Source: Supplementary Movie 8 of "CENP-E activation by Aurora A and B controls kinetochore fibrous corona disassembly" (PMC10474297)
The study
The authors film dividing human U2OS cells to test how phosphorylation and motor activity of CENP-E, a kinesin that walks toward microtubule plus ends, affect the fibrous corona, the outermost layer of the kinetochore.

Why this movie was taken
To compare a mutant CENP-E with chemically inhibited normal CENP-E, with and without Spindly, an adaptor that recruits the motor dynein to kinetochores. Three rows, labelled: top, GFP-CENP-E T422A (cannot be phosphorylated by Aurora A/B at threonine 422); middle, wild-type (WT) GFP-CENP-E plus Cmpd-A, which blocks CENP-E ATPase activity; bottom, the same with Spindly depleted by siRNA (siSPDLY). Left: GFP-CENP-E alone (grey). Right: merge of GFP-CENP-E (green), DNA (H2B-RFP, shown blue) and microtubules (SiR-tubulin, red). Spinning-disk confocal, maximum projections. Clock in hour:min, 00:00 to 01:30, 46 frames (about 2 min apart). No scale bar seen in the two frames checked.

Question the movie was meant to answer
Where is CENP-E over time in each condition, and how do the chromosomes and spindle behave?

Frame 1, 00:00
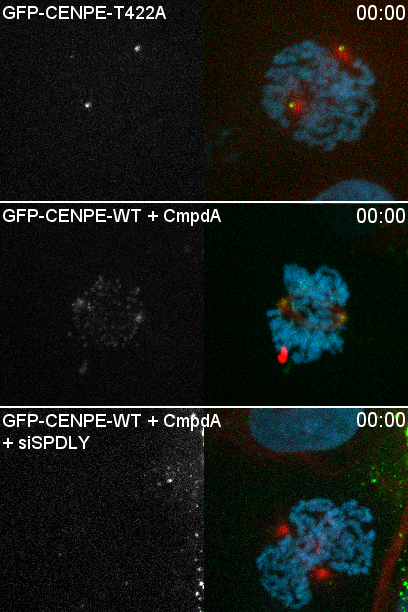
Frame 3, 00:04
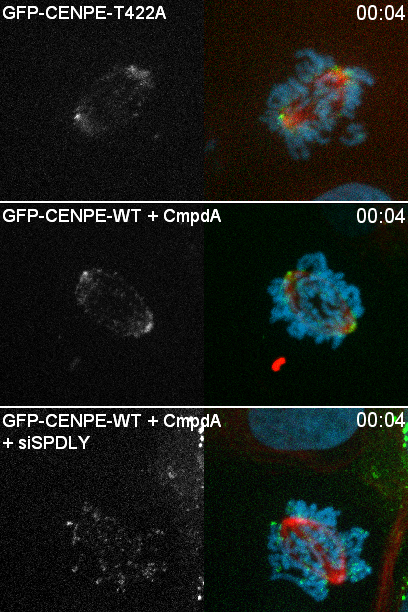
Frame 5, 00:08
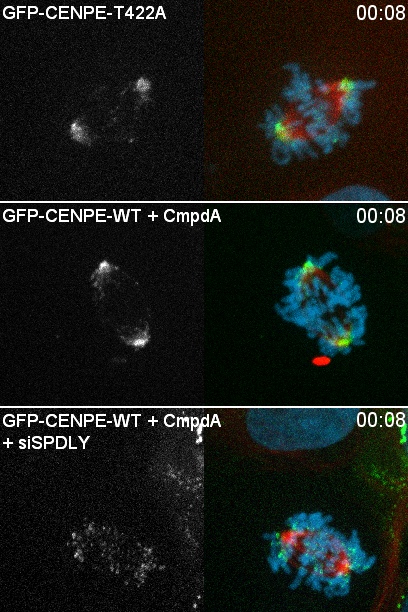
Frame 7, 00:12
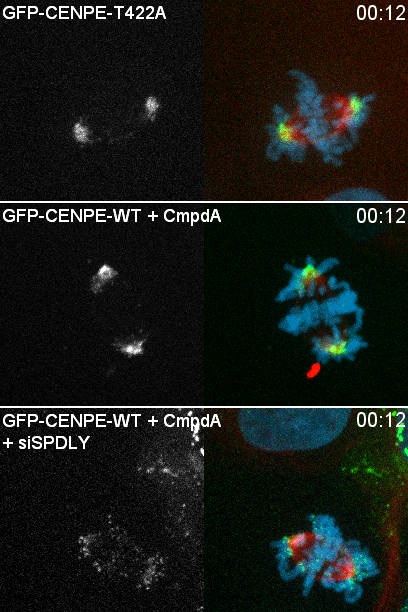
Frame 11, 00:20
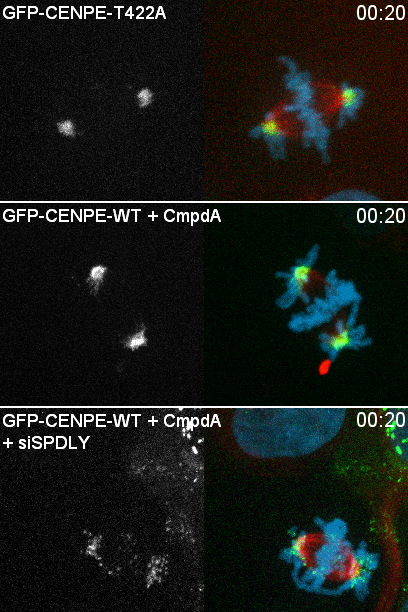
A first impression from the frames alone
T422A CENP-E sits at both centrosomes before any kinetochore signal exists. Seen: at 00:00 each T422A aster holds one sharp CENP-E dot and the chromosomes show none. At 00:02 the dots persist while faint chromosome puncta appear. The Spindly-depleted wild-type cell, also blank on its chromosomes at 00:00, has no dots on its asters. Known: corona CENP-E loads at about nuclear envelope breakdown, and Aurora A, one of the kinases for T422, works at centrosomes. Inference: unphosphorylated CENP-E may accumulate at centrosomes independently of kinetochore stripping, so part of the later polar cap need not come from coronas. Differences in expression, inhibitor or Spindly could also explain the contrast.

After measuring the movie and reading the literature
Mutant CENP-E marks asters before kinetochores load
In all seven filmed cells with a CENP-E motor that Aurora kinases cannot phosphorylate at one key site, the motor was already concentrated at the centrosome region in the first frame, and in four of them the nucleus still kept the protein out, so this early pool probably did not come off kinetochores.

First, what could not be tested. No movie has a pericentrin marker, an envelope reporter or matched expression, so centrosome position is read from tubulin, envelope state from GFP exclusion, and the role of phosphorylation remains inference.

The observation is real. In Movie 8 the T422A cell at 00:00 has one strong CENP-E spot beside each aster, over 50 SD above background, and no visible kinetochore array. The Spindly-depleted wild-type cell has equally bright asters without CENP-E. That comparison is weaker than it looks: the wild-type nucleus still excludes GFP (0.88) and the T422A nucleus does not (1.03), so the stages differ. The wild-type asters do remain blank two minutes later, when its kinetochores are loading.

The pattern repeats. Seven of seven T422A cells, in five movies, carry the signal at the first frame; the tubulin aster is visible in six. GFP is excluded from the nucleus in four of seven, in Movie 2 convincingly only at the second frame, and not in three, including the Movie 8 cell. All three Spindly-depleted T422A cells have it, two with exclusion, though they also show a few other puncta. Most simply, the early pool is not stripped corona, but the Movie 8 cell alone cannot show this.

Is it the missing phosphate? For: one of one Aurora A-inhibited wild-type cell shows the same spot with GFP excluded, and the paper's T422A/W423A cell has it while W423A lacks a clear one. Against: wild-type cells without CENP-E or Aurora inhibitors are not blank. Of three, one has signal at both asters, one at one of two, and one is borderline a frame later. Wild type with GSK923295 has it in two of two. Expression may differ.

Importance is limited. The first-frame spots hold about 20% of the final polar signal in one cell. In a Spindly-depleted T422A cell the aster signal halves in one frame, and the paper finds such poles no brighter than wild type later. The pool can seed the cap but does not sustain it, so the paper's stripping model stands. Only its timing, 'immediately after' envelope breakdown, looks late.

The paper prints these first-frame spots in Figs 1a, 1d, 3a, 5e and Supp Figs 3b, 5a, 6b without comment. The nearest known work, PMC7979751, places CENP-E around centrosomes in G2 and dispersed by prophase. What is left as new is persistence of the T422A and Aurora A-inhibited motor at mitotic entry. My searches found no paper stating it.

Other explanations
1. Envelope open, kinetochores already shedding. For: 3 of 7 T422A cells, including the Movie 8 cell, show no exclusion; the authors treat 00:00 as about NEB. Against: 4 of 7 do exclude; spots in 3 of 3 Spindly-depleted cells. About 15% overall; for the Movie 8 cell alone it cannot be ruled out.
2. Expression level or GFP-CENP-E aggregates gathered at centrosomes. For: bright cytoplasmic bodies in both lines, including nocodazole cells; bright patch in WT M1. Against: both asters marked in most T422A cells; W423A line lacks a clear spot. About 30%.
3. Ordinary WT behaviour, with genotype adding little. For: WT M9 halo, M2 one aster, and PMC7979751. Against: WT weaker, diffuse or scattered. About 35%; overlaps with 2.
4. Motor inactivity in general rather than phosphorylation. For: WT+GSK923295 has aster signal in 2 of 2 cells, but that drug locks the motor on microtubules. WT+Cmpd-A+siSPDLY has none (0 of 1), which is against it; WT+Cmpd-A starts after loading.
5. Bleed-through or display artefact: under 2%.

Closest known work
PMC7979751 (Owa & Dynlacht 2021; opened) is nearest: endogenous CENP-E is enriched around centrosomes in late S/G2 and dispersed by prophase; GSK923295 or CENP-E loss leaves PCM1 at centrosomes. Same: kinetochore-independent pericentrosomal CENP-E. Left as new: T422A, and Aurora A-inhibited WT, still there at mitotic entry, in living cells and without Spindly.
PMC10474297 (source; opened): same cells, signal printed but dated after NEB and attributed to stripping.
PMC12540731 (opened): T422A cells and centriole number; no prophase CENP-E localisation in the passages read.
Abstracts only, not opened: PMC11693568, PMC12540835, PMC10140047; none states this.

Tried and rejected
Tubulin crosstalk (rejected). Chance placement (rejected). Proving a closed envelope in the Movie 8 cell (failed, 1.03). Treating the Movie 8 rows as stage-matched (rejected: 1.03 v 0.88). Saying 'all seven with visible asters' (narrowed to 6; Movie 2 too dim). Merged-panel green for exclusion (DNA overlay contaminates it; grey panel used). First automatic passes picked separators, label pixels and red debris, then masked. WT+Cmpd-A row not a control: kinetochores loaded at 00:00. Absolute brightness not compared across rows.

